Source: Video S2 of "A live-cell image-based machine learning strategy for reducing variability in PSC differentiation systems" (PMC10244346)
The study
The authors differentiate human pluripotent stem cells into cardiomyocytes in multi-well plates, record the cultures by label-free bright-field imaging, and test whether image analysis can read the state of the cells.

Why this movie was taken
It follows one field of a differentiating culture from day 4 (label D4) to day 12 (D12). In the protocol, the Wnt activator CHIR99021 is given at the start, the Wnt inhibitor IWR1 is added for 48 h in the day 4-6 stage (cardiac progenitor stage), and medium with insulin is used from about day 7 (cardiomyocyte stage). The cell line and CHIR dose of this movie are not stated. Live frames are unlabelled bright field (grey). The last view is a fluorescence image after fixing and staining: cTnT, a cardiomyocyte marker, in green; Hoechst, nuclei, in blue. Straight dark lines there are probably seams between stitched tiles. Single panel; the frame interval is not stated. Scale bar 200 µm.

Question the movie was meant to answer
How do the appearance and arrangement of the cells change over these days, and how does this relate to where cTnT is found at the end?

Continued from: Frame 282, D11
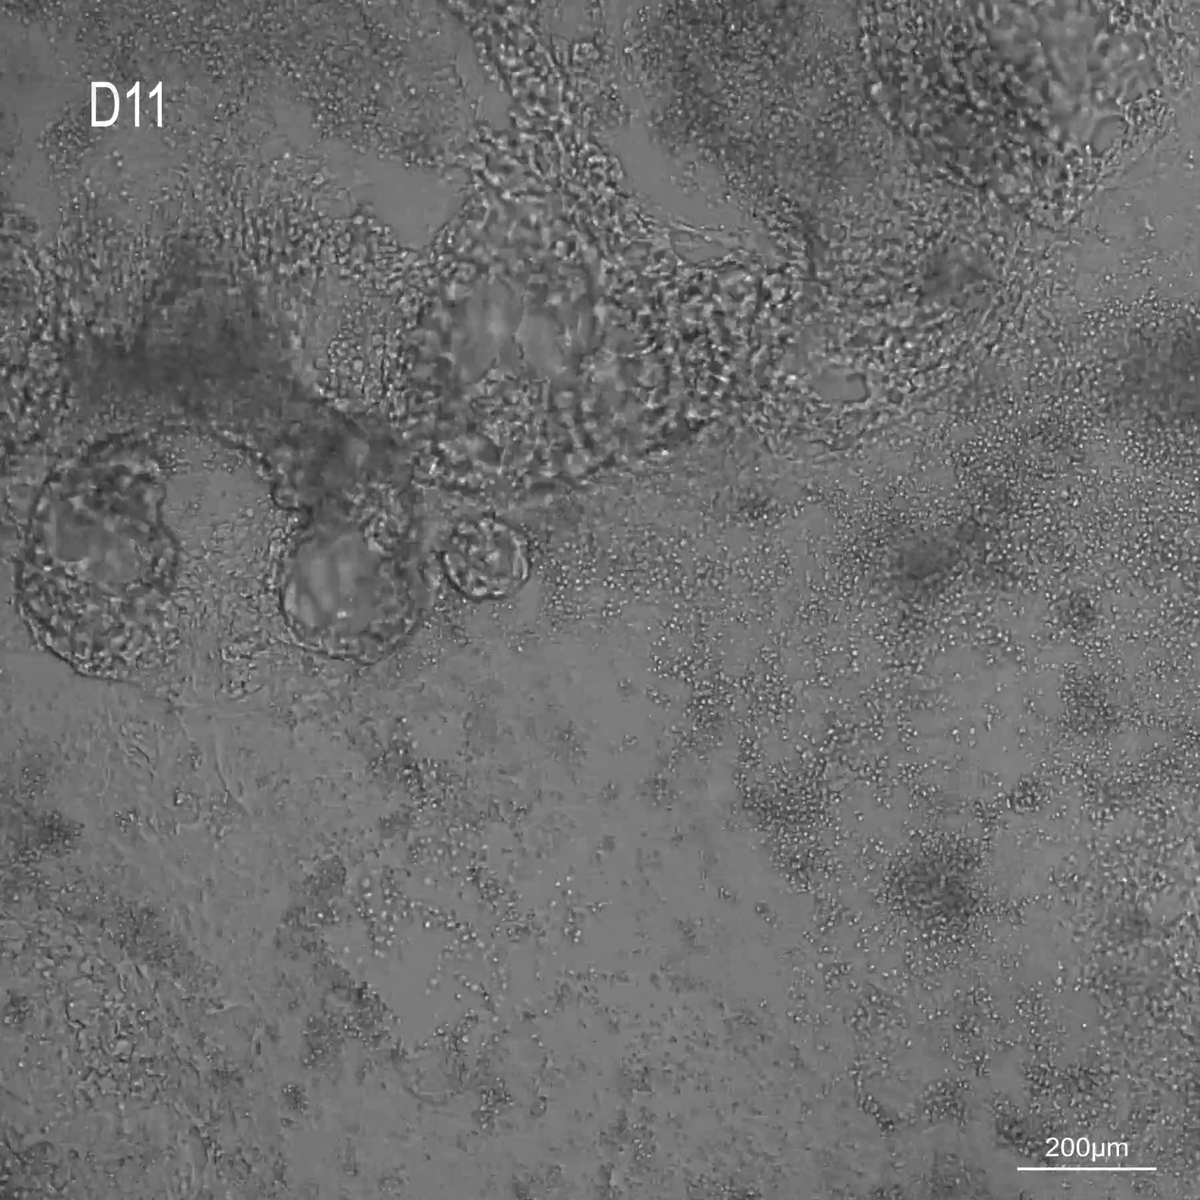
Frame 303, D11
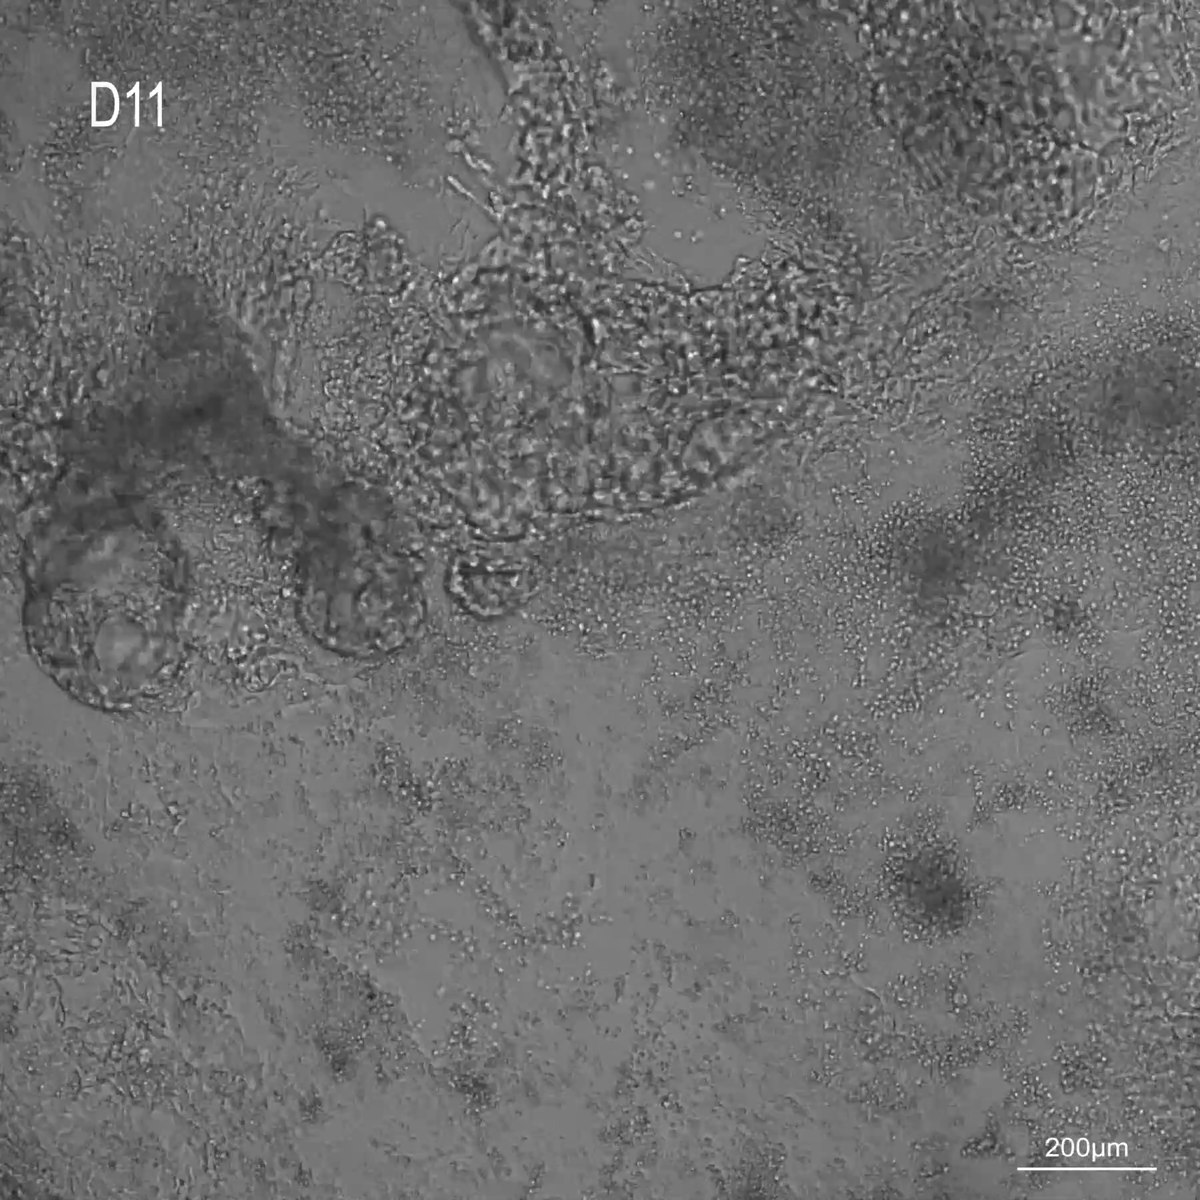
The attached tissue is contracting into separate, compact bodies, gradually and without a stirring step. The network to the right of the central dome withdraws from its ragged outer part and condenses into a firm-edged wedge. Only thin, elongated cells now span the way to the top-right mass, so the continuous arc seen at day 10 has thinned there. Cohesion and actomyosin tension probably outpull the substrate, leaving the most adherent cells behind. Late on, slender processes project from the cord's base, perhaps cells stretched by the pull.

The mound narrows and shifts down toward its two lobes, while debris on the right holds its position, so the tissue itself is moving. The arched rim loses its sharp edge and the patch beneath it shrinks and fills with granular material. The right lobe's translucent centre gives way to darker tissue, as expected of thickening or a draining cavity, yet the left lobe gains a small translucent compartment. The dome's lower edge advances onto the small round body, which finally looks flattened or partly covered. Muscle identity still awaits cTnT.

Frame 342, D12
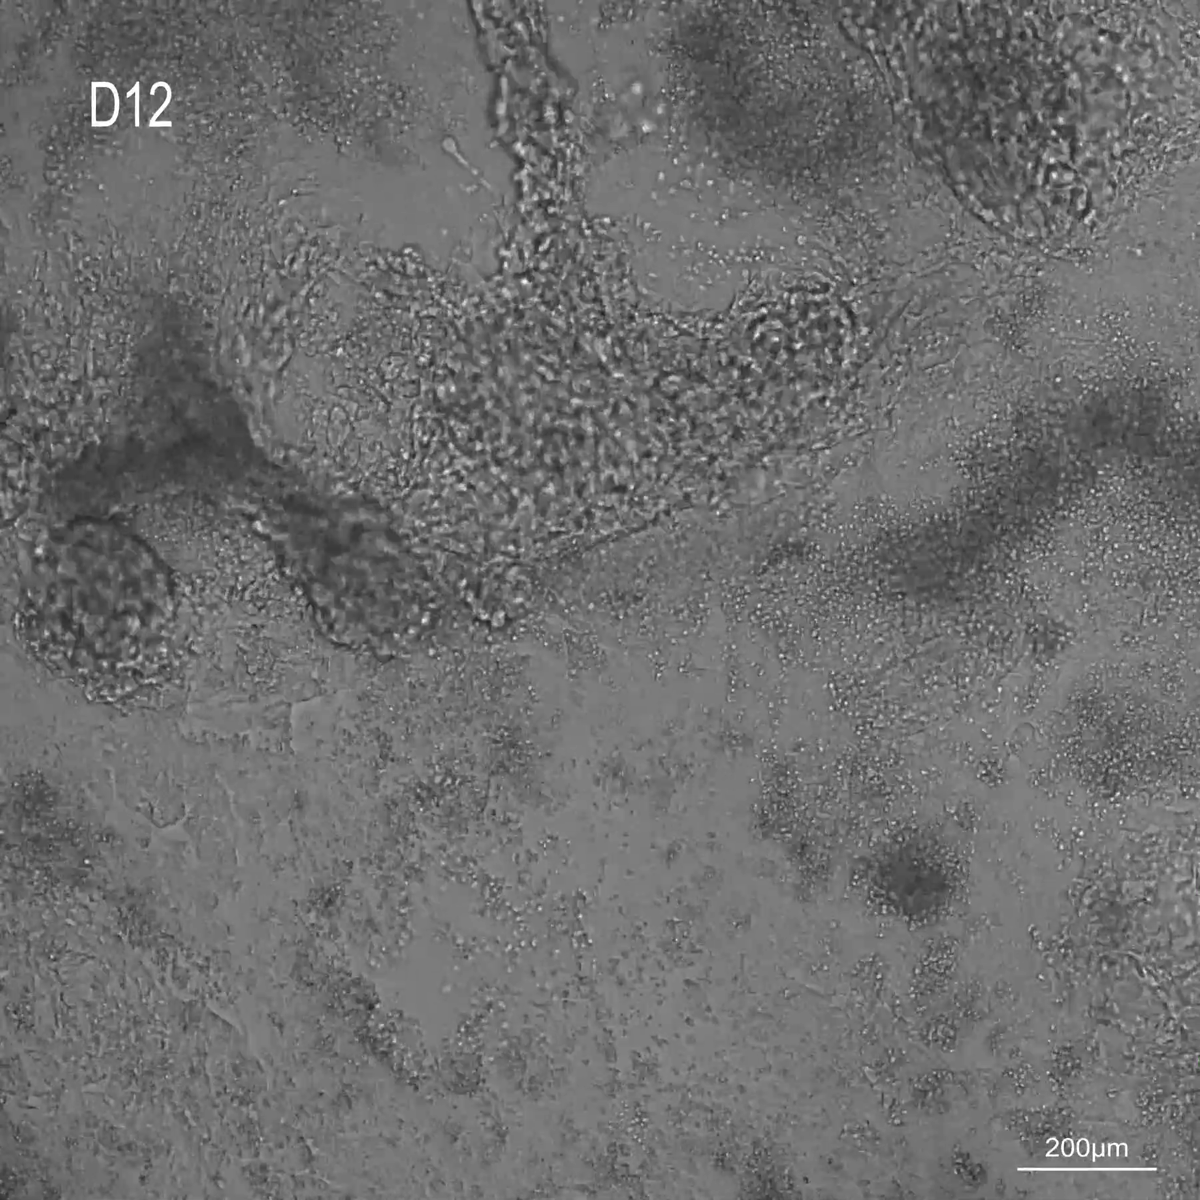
The attached tissue is finishing its condensation into solid, compact bodies, gradually and with no jump at the switch to day 12. The left lobe steadily loses its translucent compartments, including the one that appeared late on day 11, and becomes uniformly coarse and dark. It draws up into a rounder body with a firm upper edge, leaving a looser fringe of cells below. The central dome's smooth centre also fills with granular texture. Cavities draining as cells pack inward would explain both, though thickening tissue or focus could hide remaining spaces.

The small round body comes into contact with both the right lobe and the dome. Its upper border merges with the dome's edge, while its lower border still bulges as a separate rounded rim. Cell-cell adhesion may be joining it to its neighbours, but the dome could also simply cover part of it. The cord narrows and the top-right mass gains a rounder border, as expected of continued tension, while one slender process with a bulbous tip remains beside the cord. Having moved toward the lobes on day 11, the mound now nearly stops. Flat cells persist below and debris largely holds its place. Cardiomyocyte identity remains untested.

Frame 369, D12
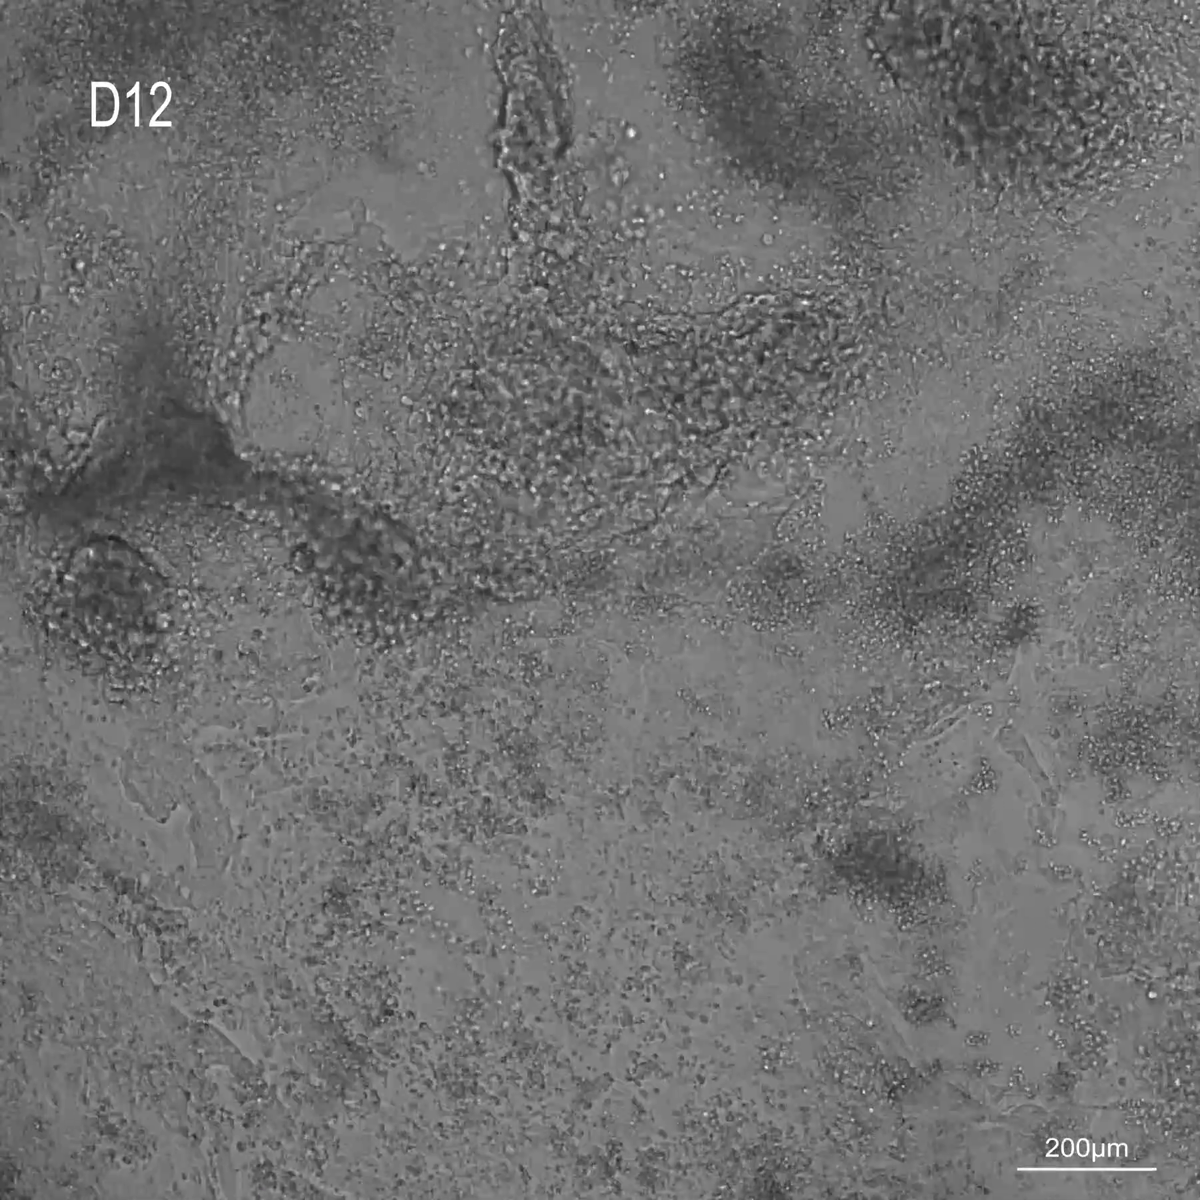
The attached tissue keeps condensing slowly through day 12, then its appearance changes in one larger step at the end. Beside the mound, a smooth, rounded opening gains a clearer border, as expected if cells are pulled toward the mound on one side and the central dome on the other. The small round body flattens into the bridge between dome and right lobe but still shows as a low bump. It can no longer be picked out only after the final step, when the view also changes, so fusion is plausible but not established.

In the last step the cord looks pinched at its base, the lobes look smaller and the dome loses its firm lower edge. Continued contraction could contribute, but a focal plane nearer the substrate probably explains much of this, since broad, sharp-edged flat cells appear at the lower left and right. Loose bodies also spread over the lower left and one right-hand clump smears, while the larger debris band holds, suggesting mild stirring that uncovered some flat cells. These spread cells look unlike the compact tissue, but only cTnT can show which population became cardiomyocytes.

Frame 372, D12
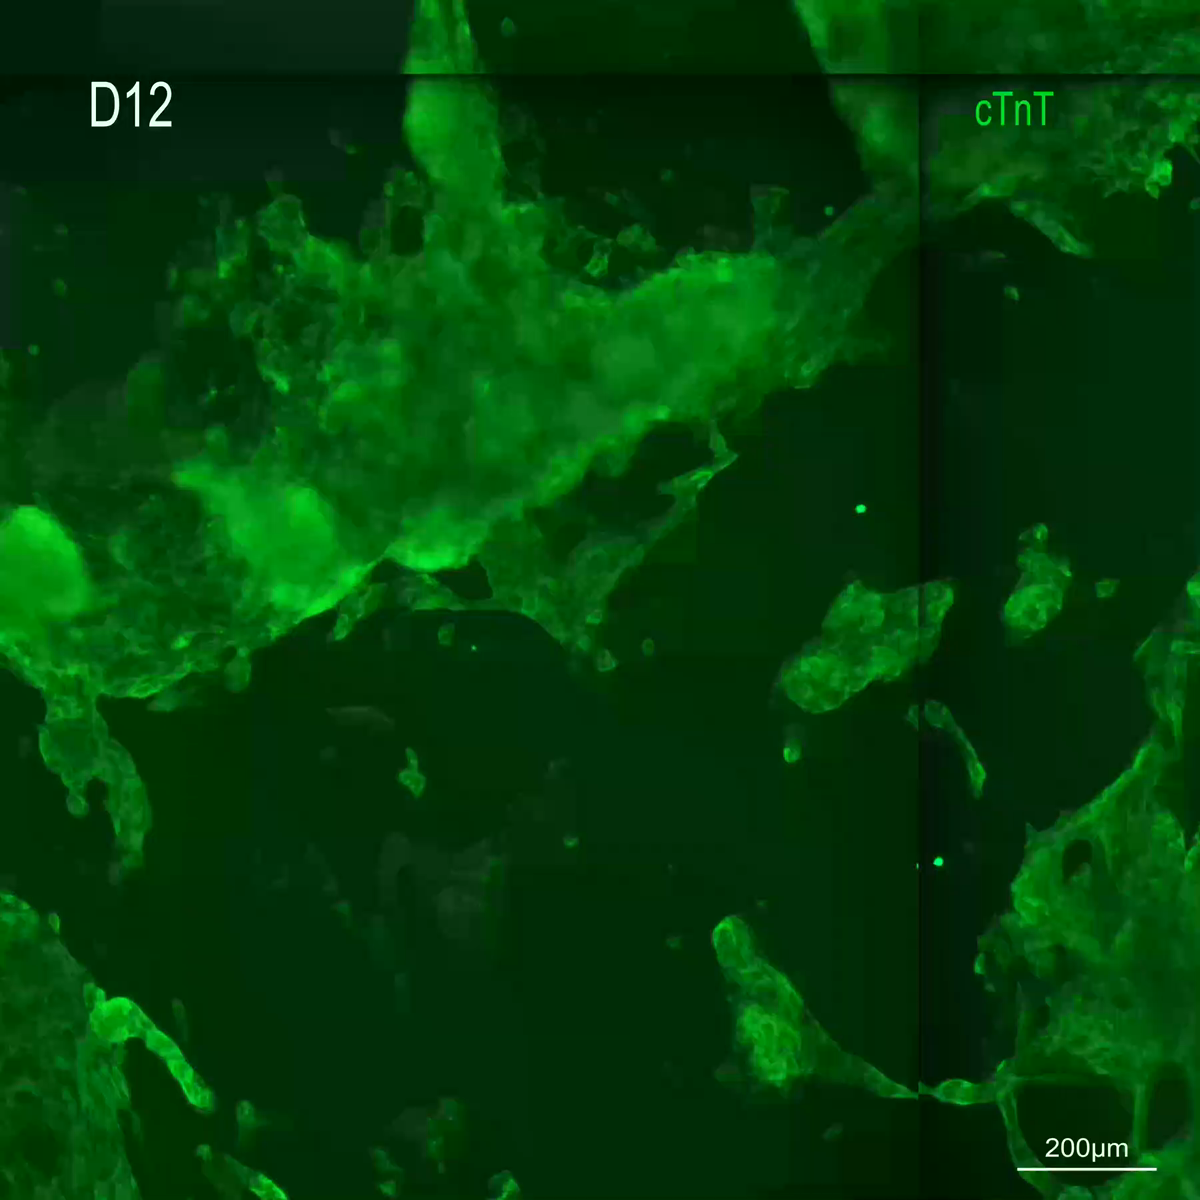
The stain shows that much of the condensed tissue had become cardiomyocytes. cTnT anchors the troponin complex to thin filaments, so it marks contractile machinery, although the time it switched on is not shown and views more than an hour apart could not show beating. The last live view simply holds until the stain, so changes up to fixation were not recorded. Allowing for an offset of about 0.13 mm, cTnT fills both lobes, the dome and wedge, the cord and the top-right mass, while the opening beside the mound is darker. It also marks the thin sheet between wedge and top-right mass, where elongated cells bridged the gap from day 11. The lobes shine brightest, partly perhaps because thick tissue adds signal.

The mound's expected position is barely above background, so it was probably a different cell type, or was lost or poorly stained during processing; compactness alone does not predict fate. The debris bands have no matching cTnT pattern, as expected of dead cells or cells without contractile machinery. Several thin, spread outlines at the lower left and right do match cTnT-positive strands and islands, so my day 8 guess that flat cells were non-muscle was wrong for at least some. Without clear nuclei here, dark areas could be empty or hold other cells.

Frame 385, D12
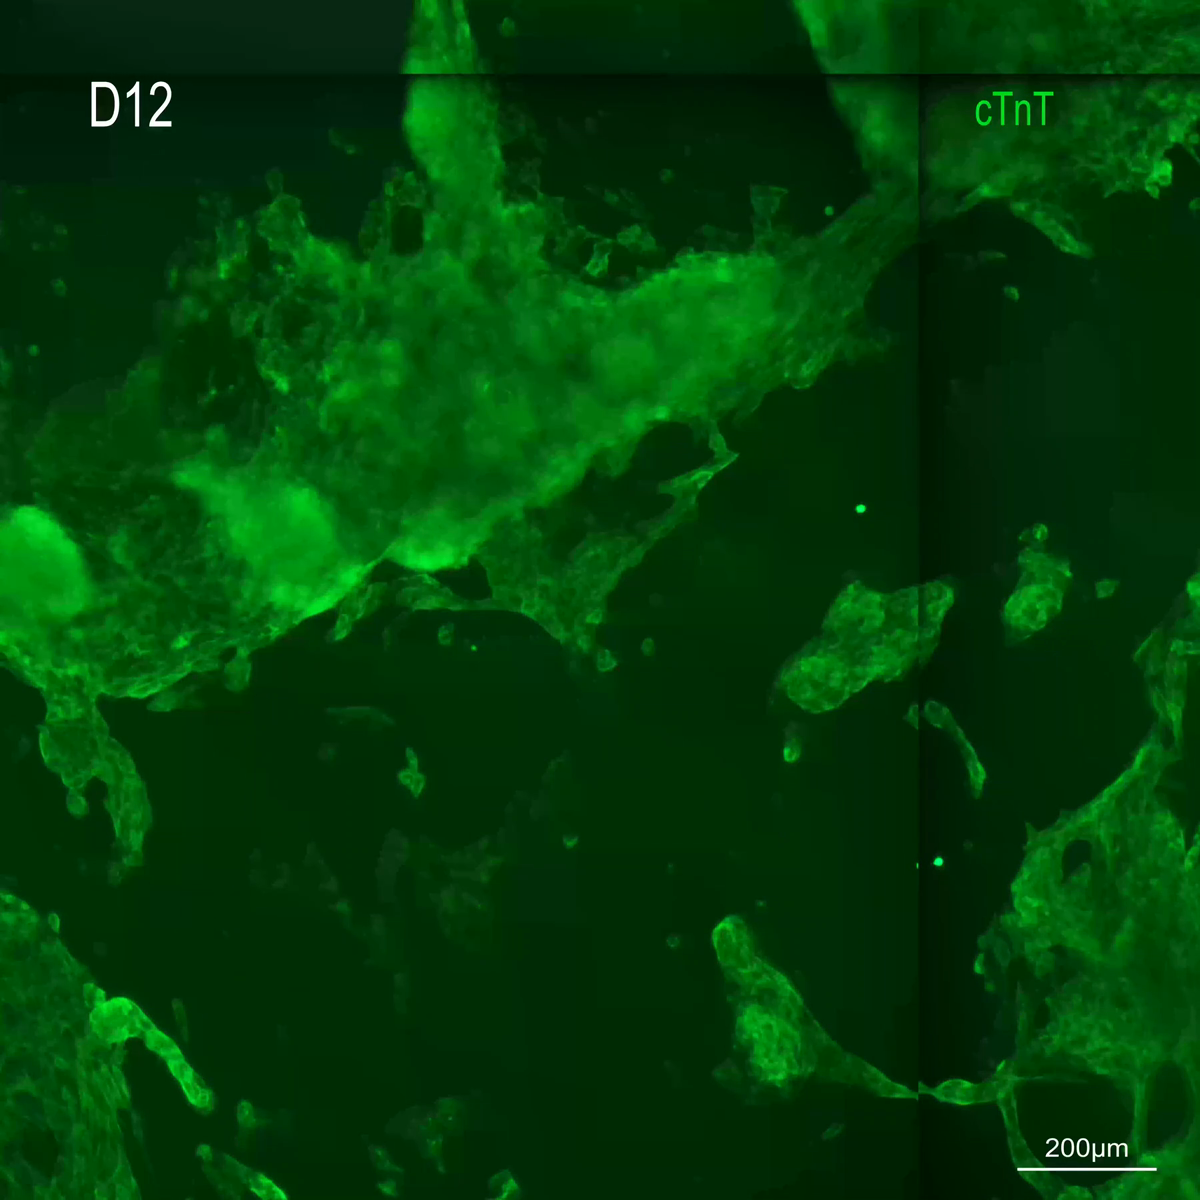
The cells are fixed, so nothing moves or changes here: the same cTnT-positive lobes, dome, wedge, cord and spread islands persist throughout. The slightly clearer texture is image compression, not rising cTnT.

The held pattern shows that cTnT-positive cells occupy two arrangements, a thick connected mass and thinner, separate islands, some joined by narrow strands, as at the lower right. The strands could be cells stretched as neighbouring islands pulled apart, or cells that spread and linked up; a fixed image cannot separate these. The islands' fine, fibrous texture is compatible with cTnT on myofibrils, but striations are not resolved at this scale.

Very faint outlines in the open ground below the main tissue suggest that some of it holds cells with little or no cTnT, or stained remnants, rather than bare substrate. Without visible nuclei, neither their number nor the cardiomyocyte fraction can be judged.

